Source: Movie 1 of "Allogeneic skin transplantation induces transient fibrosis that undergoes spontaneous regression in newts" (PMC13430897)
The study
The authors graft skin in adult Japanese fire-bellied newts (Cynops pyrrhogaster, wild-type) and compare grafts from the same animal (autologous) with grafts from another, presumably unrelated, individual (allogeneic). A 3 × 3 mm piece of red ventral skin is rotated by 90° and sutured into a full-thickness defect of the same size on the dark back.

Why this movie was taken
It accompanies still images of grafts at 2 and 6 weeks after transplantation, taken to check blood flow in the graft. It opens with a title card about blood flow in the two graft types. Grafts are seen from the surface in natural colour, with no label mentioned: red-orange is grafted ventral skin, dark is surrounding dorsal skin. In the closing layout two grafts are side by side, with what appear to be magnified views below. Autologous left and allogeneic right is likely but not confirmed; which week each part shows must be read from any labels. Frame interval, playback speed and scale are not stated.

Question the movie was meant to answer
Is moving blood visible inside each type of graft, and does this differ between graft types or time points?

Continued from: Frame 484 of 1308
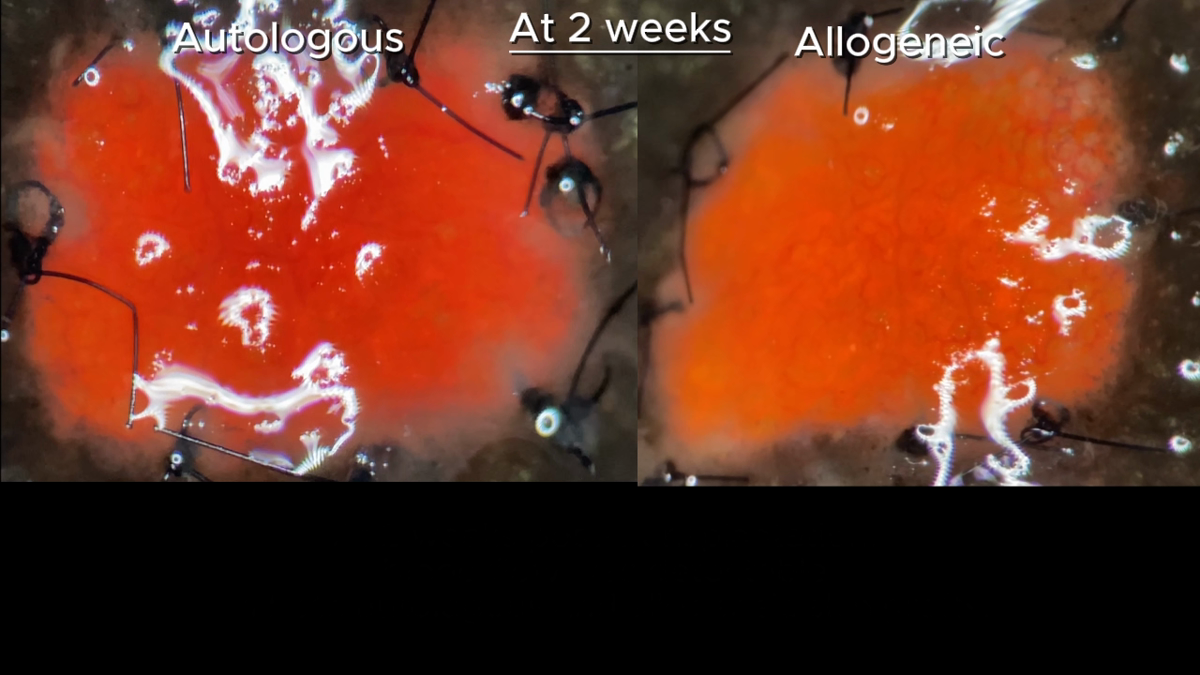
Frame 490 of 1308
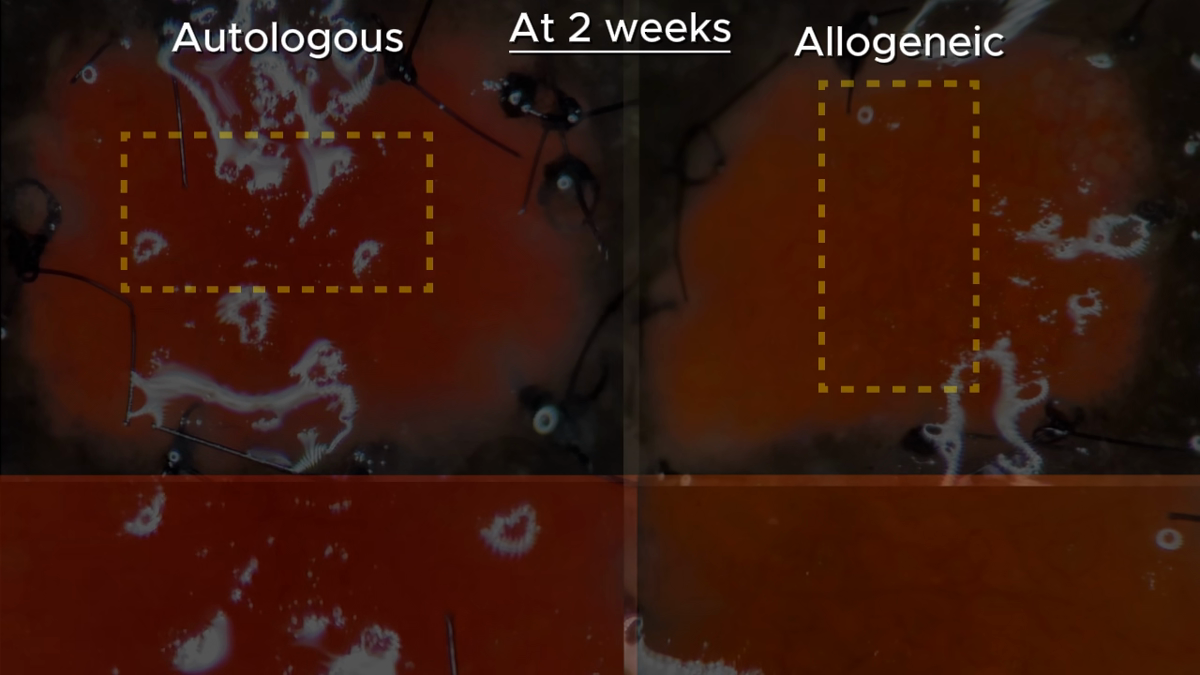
Neither graft visibly changes; the darkening comes from the transition to a new layout, not from failing perfusion. The authors now outline a central region of each graft and begin to show it enlarged. Following blood there would show how it reaches the graft's interior, a stricter question than flow near the margin, where host vessels could supply a rim while the centre still depended on diffusion.

Both outlined regions lie under dense pigment. The thinly pigmented corner of the allogeneic graft is left out, so capillaries may be harder to see, but flow in these regions will be less easily explained as host tissue growing in at the edge. Faint dark lines, probably the dermal plexus, are just discernible in the allogeneic close-up; the autologous one shows no clear vessels yet. Both enlarged views are rotated relative to their grafts, so flow directions in them must be turned back before comparison. The fade is too dim and brief to follow blood.

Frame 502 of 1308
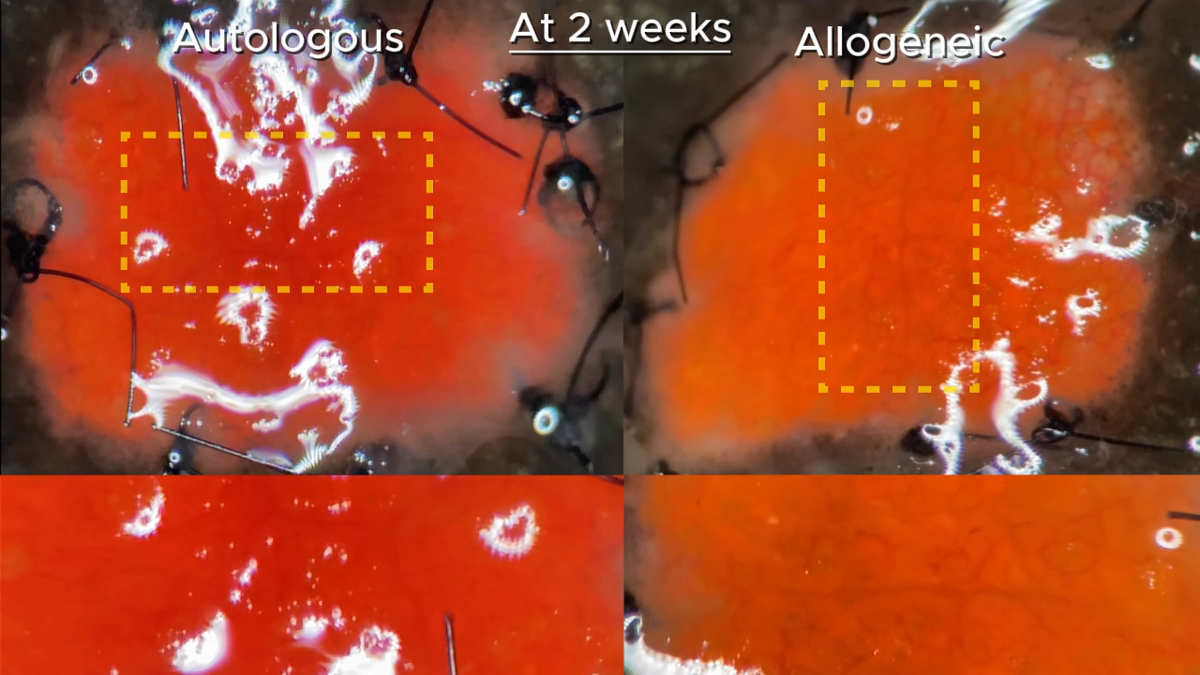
The allogeneic graft has an organised vessel network in its interior at 2 weeks. Its enlarged central region now shows a longer, slightly broader dark line giving off finer, curving branches, some of which loop back and join. That suggests a small arteriole or venule serving a capillary bed. Flow direction would tell the two apart: blood spreads from an arteriole into its branches but gathers from them into a venule. These could be donor vessels reconnected to the host or host vessels that have grown in; their shape alone cannot tell.

The autologous close-up shows only faint, broad dark streaks, perhaps vessels blurred by the denser pigment above them. Both grafts brighten together as the view fades in, so this is not blood refilling the skin, and the changing brightness leaves too little steady picture here to follow blood in the close-ups.

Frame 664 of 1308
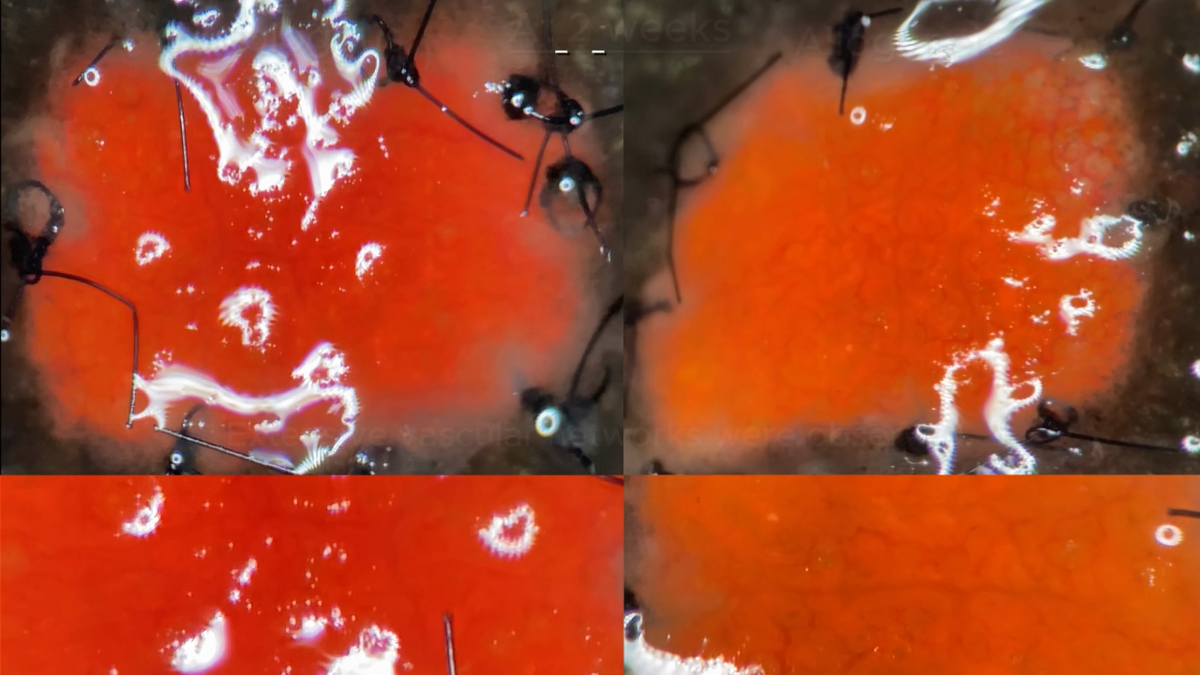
Blood runs through a dense capillary bed in the allogeneic graft's interior. In its close-up, red-cell packets stream along most of the fine curving branches and around closed loops, crossing a typical branch in about 20 frames. Most branches with a clear direction carry blood away from the longer central vessel, on both of its sides, so that vessel is probably an arteriole feeding the bed. Its own flow cannot be resolved, perhaps because it lies deeper or its column of blood is more even, and a few branches run the other way.

The autologous close-up shows moving blood too, in fewer places, with its faint streaks still under dense pigment and glare. This is probably poorer visibility, not poorer perfusion. The authors' caption says extensive vascular networks were observed, without naming a graft; the allogeneic view supports that best. The footage is the same 2-week recording played again.

Such an ordered layout at 2 weeks probably favours donor vessels that rejoined host ones over wholly new ingrowth, which is often more irregular, though regrowth or a mixture remains possible. The origin matters: donor endothelium would carry foreign MHC and be a target for T cells, whereas host endothelium would be largely spared.

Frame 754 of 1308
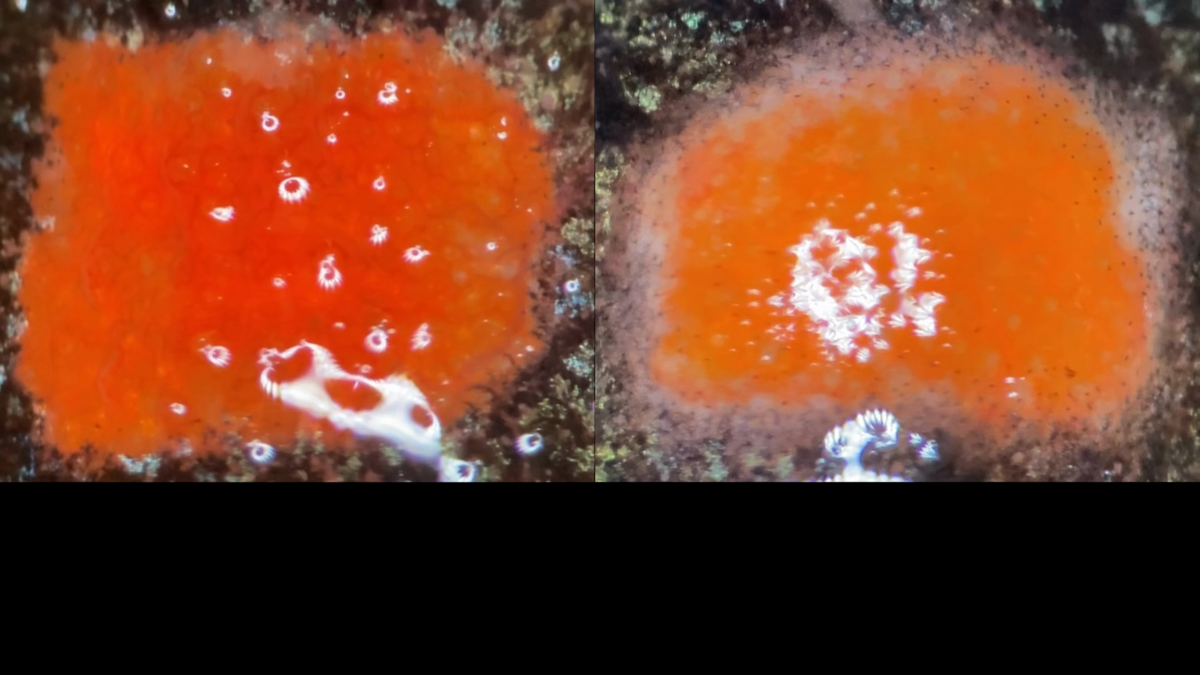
By 6 weeks, the age given by the new title, the two grafts have diverged. The left one, probably autologous as before, has integrated: its dense ventral pigment now meets the dark host skin almost directly, so pigment cells seem to have filled most of the pale healing band seen at 2 weeks. Faint dark lines, possibly vessels, cross its dermis.

The right graft, probably allogeneic, is ringed by a broad pale zone. Small dark specks, perhaps host melanophores, dot this zone and the graft's edge. Immune loss of donor pigment cells from the margin inward would explain it, but so would slow host repigmentation or graft shrinkage. The central pigment persists without blackened necrosis, so any rejection looks partial.

No branching network like that of the 2-week allogeneic graft is visible here. That could mean vessel loss or blood-poor capillaries, but also overlying pigment or softer focus. No moving red cells can be followed in either graft.

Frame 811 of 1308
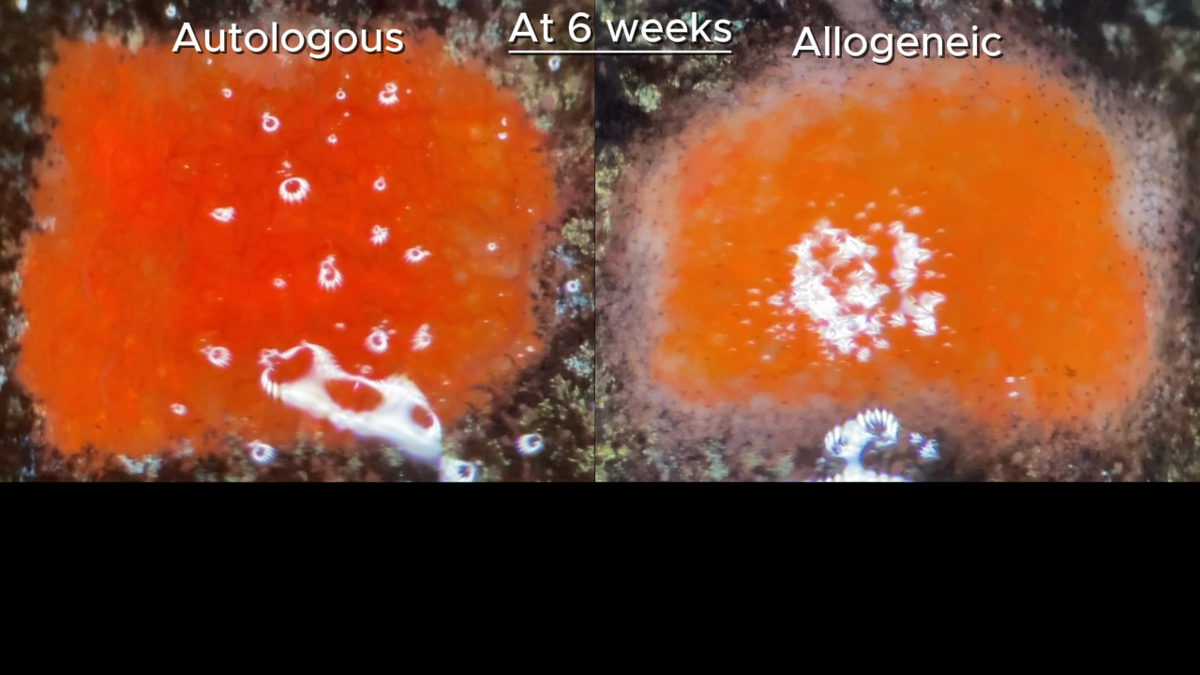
At 6 weeks blood still moves through the autologous graft, while none can be followed in the allogeneic one. In the autologous dermis, packets of contrast travel along thin vessels in fixed directions, most clearly where the pigment is less dense toward its sides, and a thin reddish line follows part of its border, possibly a vessel near the graft-host junction. The same close look at the allogeneic graft finds no path with consistent movement.

The labels now confirm which graft is which. That strengthens the immune reading of the pale ring, because the self graft, with the same kind of surgery and healing time, has almost closed its own pale margin. One graft of each type still cannot exclude differences in healing or in the donor's pigment, and it is not stated whether these are the animals shown at 2 weeks.

Pigment and margins hold still over this interval. The allogeneic graft's cloudy, pale-flecked surface could reflect pigment loss, thickened epidermis or inflammatory swelling, and the last two could also hide vessels, so missing movement favours lost flow without fully proving it.

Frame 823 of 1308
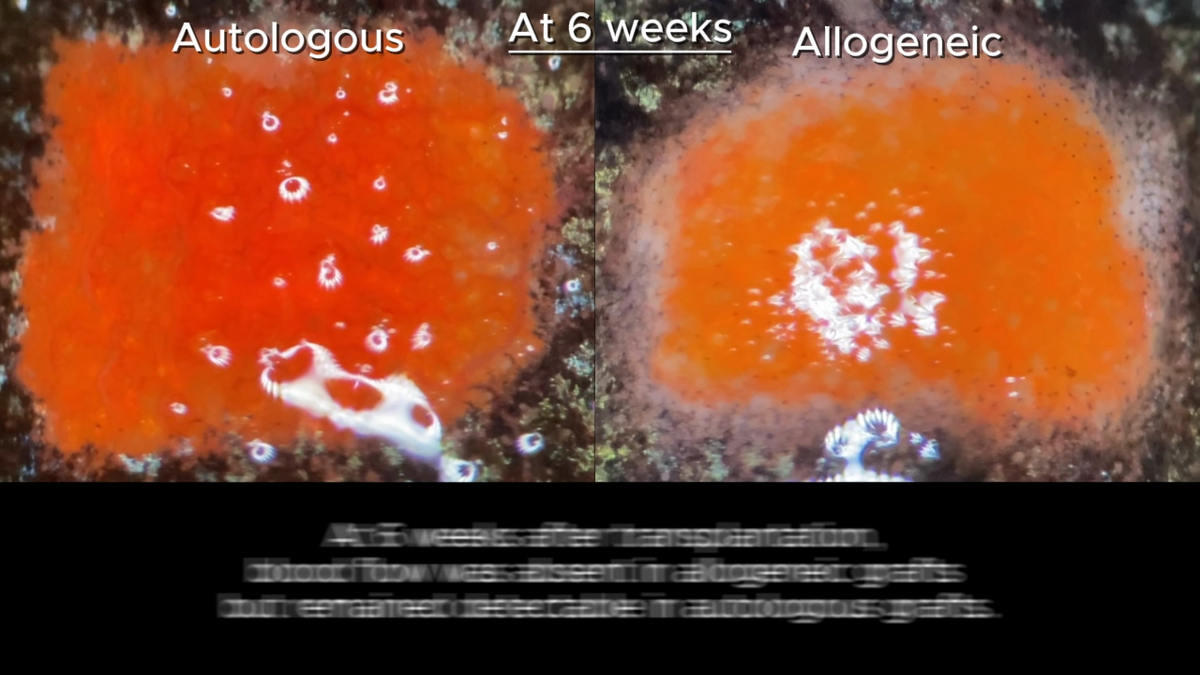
Neither graft's pigment or margin changes over this short interval. What arrives is the authors' caption, still blurred but apparently saying that at 6 weeks blood flow was absent in allogeneic grafts and remained detectable in autologous ones. That agrees with the movement just seen in the autologous vessels and its absence from the allogeneic graft, although these few frames are too brief to test it again.

Given the flow in both types at 2 weeks, allogeneic grafts would then lose a working circulation rather than fail to connect. Immune injury to donor endothelium, with clotting or capillary regression, is the probable cause, but nothing in the movie reports immune cells.

The allogeneic graft nevertheless keeps much of its pigment without blackening. Loss of flow need not kill such skin at once: it is thin, probably takes up some oxygen across its surface, and has a low metabolic demand. Its dark specks also lie well inside the pigmented field, so my suggestion of host melanophores is less secure; they could be donor melanophores or gland openings.

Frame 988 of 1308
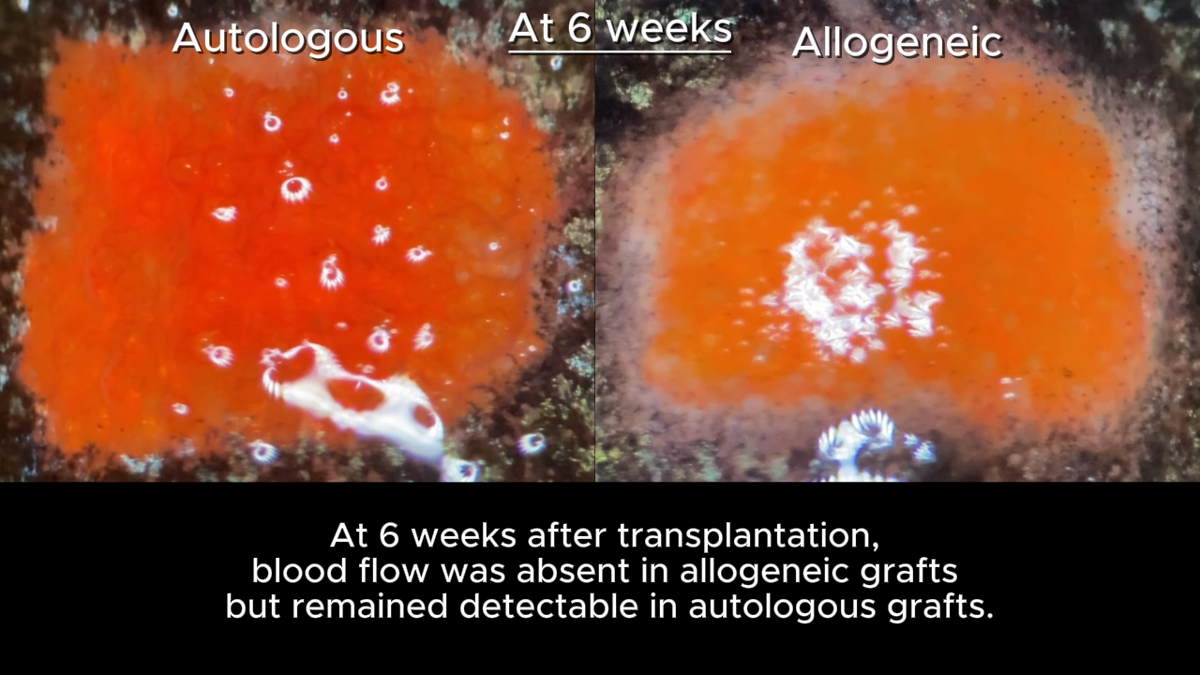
The autologous graft stays perfused and the allogeneic graft shows no detectable flow at 6 weeks, as the now-legible caption states. Over this longer interval blood advances along the autologous vessels in the same directions throughout. In the allogeneic graft no vessel path keeps a consistent movement, in the pigmented field or at its margin, and no branching network appears. Because the same inspection finds flow in the graft beside it, the absence is informative, though hazy tissue could still conceal slow or deep vessels.

A diffuse pinkish-red patch persists near one corner of the allogeneic graft, just inside the pale zone. It could be blood pooled in blocked or leaky vessels, inflamed host vessels at the border, or thinner pigment; its fixed, blurred shape does not separate these.

Around frames 937-943 the allogeneic graft and adjoining host skin shift together and their fine detail softens, probably through body movement, so this is not flow. Neither its pigment field nor its pale zone changes otherwise, as expected if rejection proceeds over days to weeks.

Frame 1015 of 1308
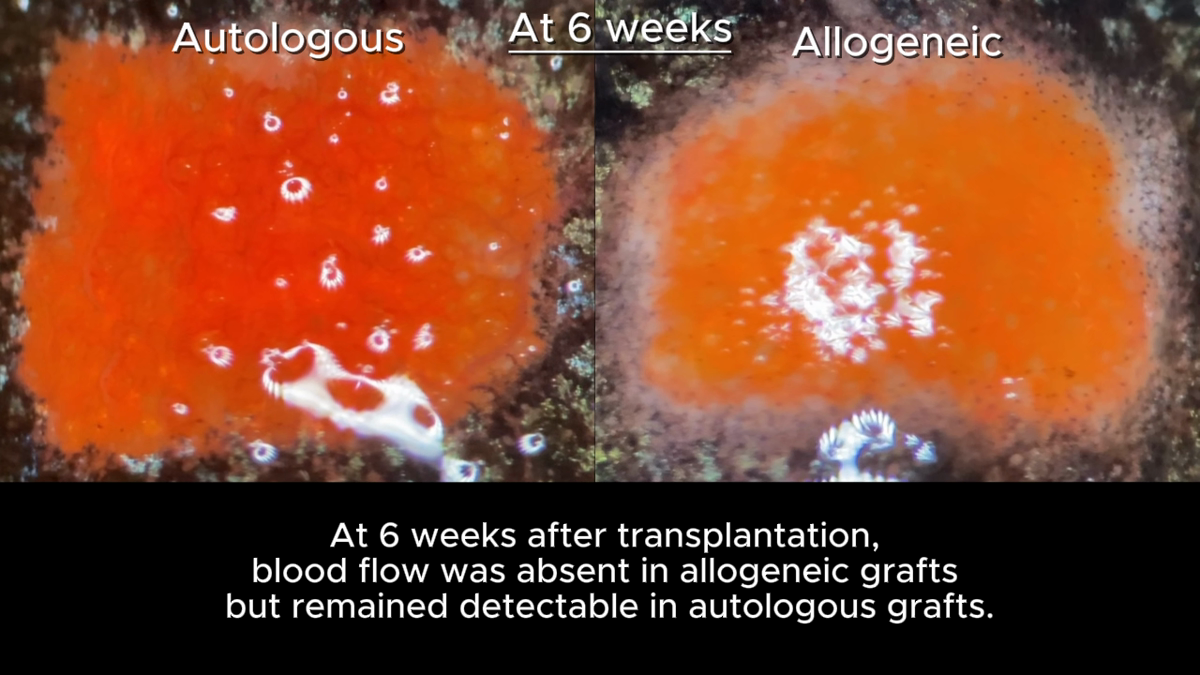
The autologous graft keeps a working dermal network at 6 weeks. Faint dark lines curve and branch across its deep-red pigment, as expected of a plexus maintained through healing, and blood continues to run along the vessels that can be followed, mostly nearer the sides than in the densest centre.

The allogeneic graft still yields no directed movement and no connected branching network. Its dark specks and a few short brownish flecks near one border remain sharp enough to make out, so soft focus alone is a weak explanation for the missing lines, although cloudy or thickened tissue could still hide them. This modestly favours vessels that have regressed or emptied. The flecks could be small remnants of trapped blood or just pigment cells. Its pale zone and pinkish-red patch do not change.

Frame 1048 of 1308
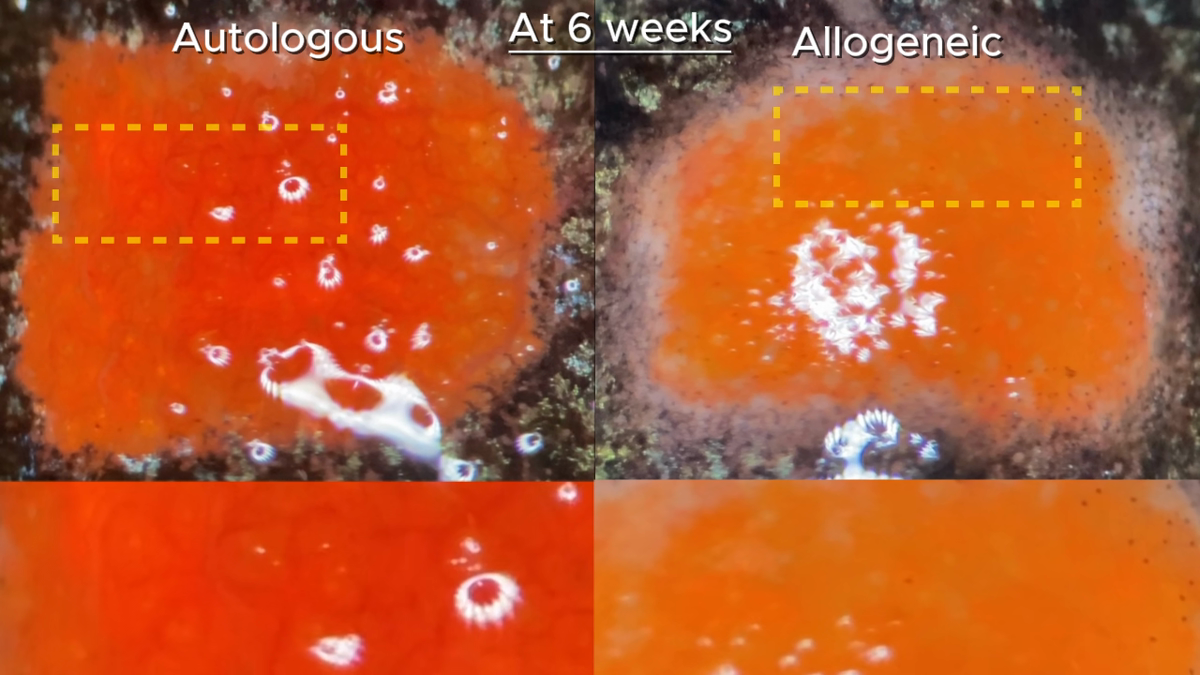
The autologous graft keeps dermal vessels at 6 weeks. Its enlarged region, running from near one margin toward the centre, shows faint dark lines that curve, and some close into rounded loops, as capillaries around skin glands or a rejoining plexus would.

The allogeneic close-up shows no such lines. It stays a cloudy, nearly even pigment field with pale patches, even though it reaches the pale border, where host vessels could most easily have supplied a rim. This strengthens the case for regressed or emptied vessels, but hazy, swollen or thickened tissue could still hide them. Dark specks gather toward the pale corner and thin out inward, which slightly revives the idea of host melanophores entering from the edge, though gland openings could show best where pigment is sparse.

The close-ups brighten together as they fade in, so this is not refilling, and the fade is too brief to follow blood in them. The 6-week recording also starts again here, so the skin that follows is the same stretch of time, not a later one.

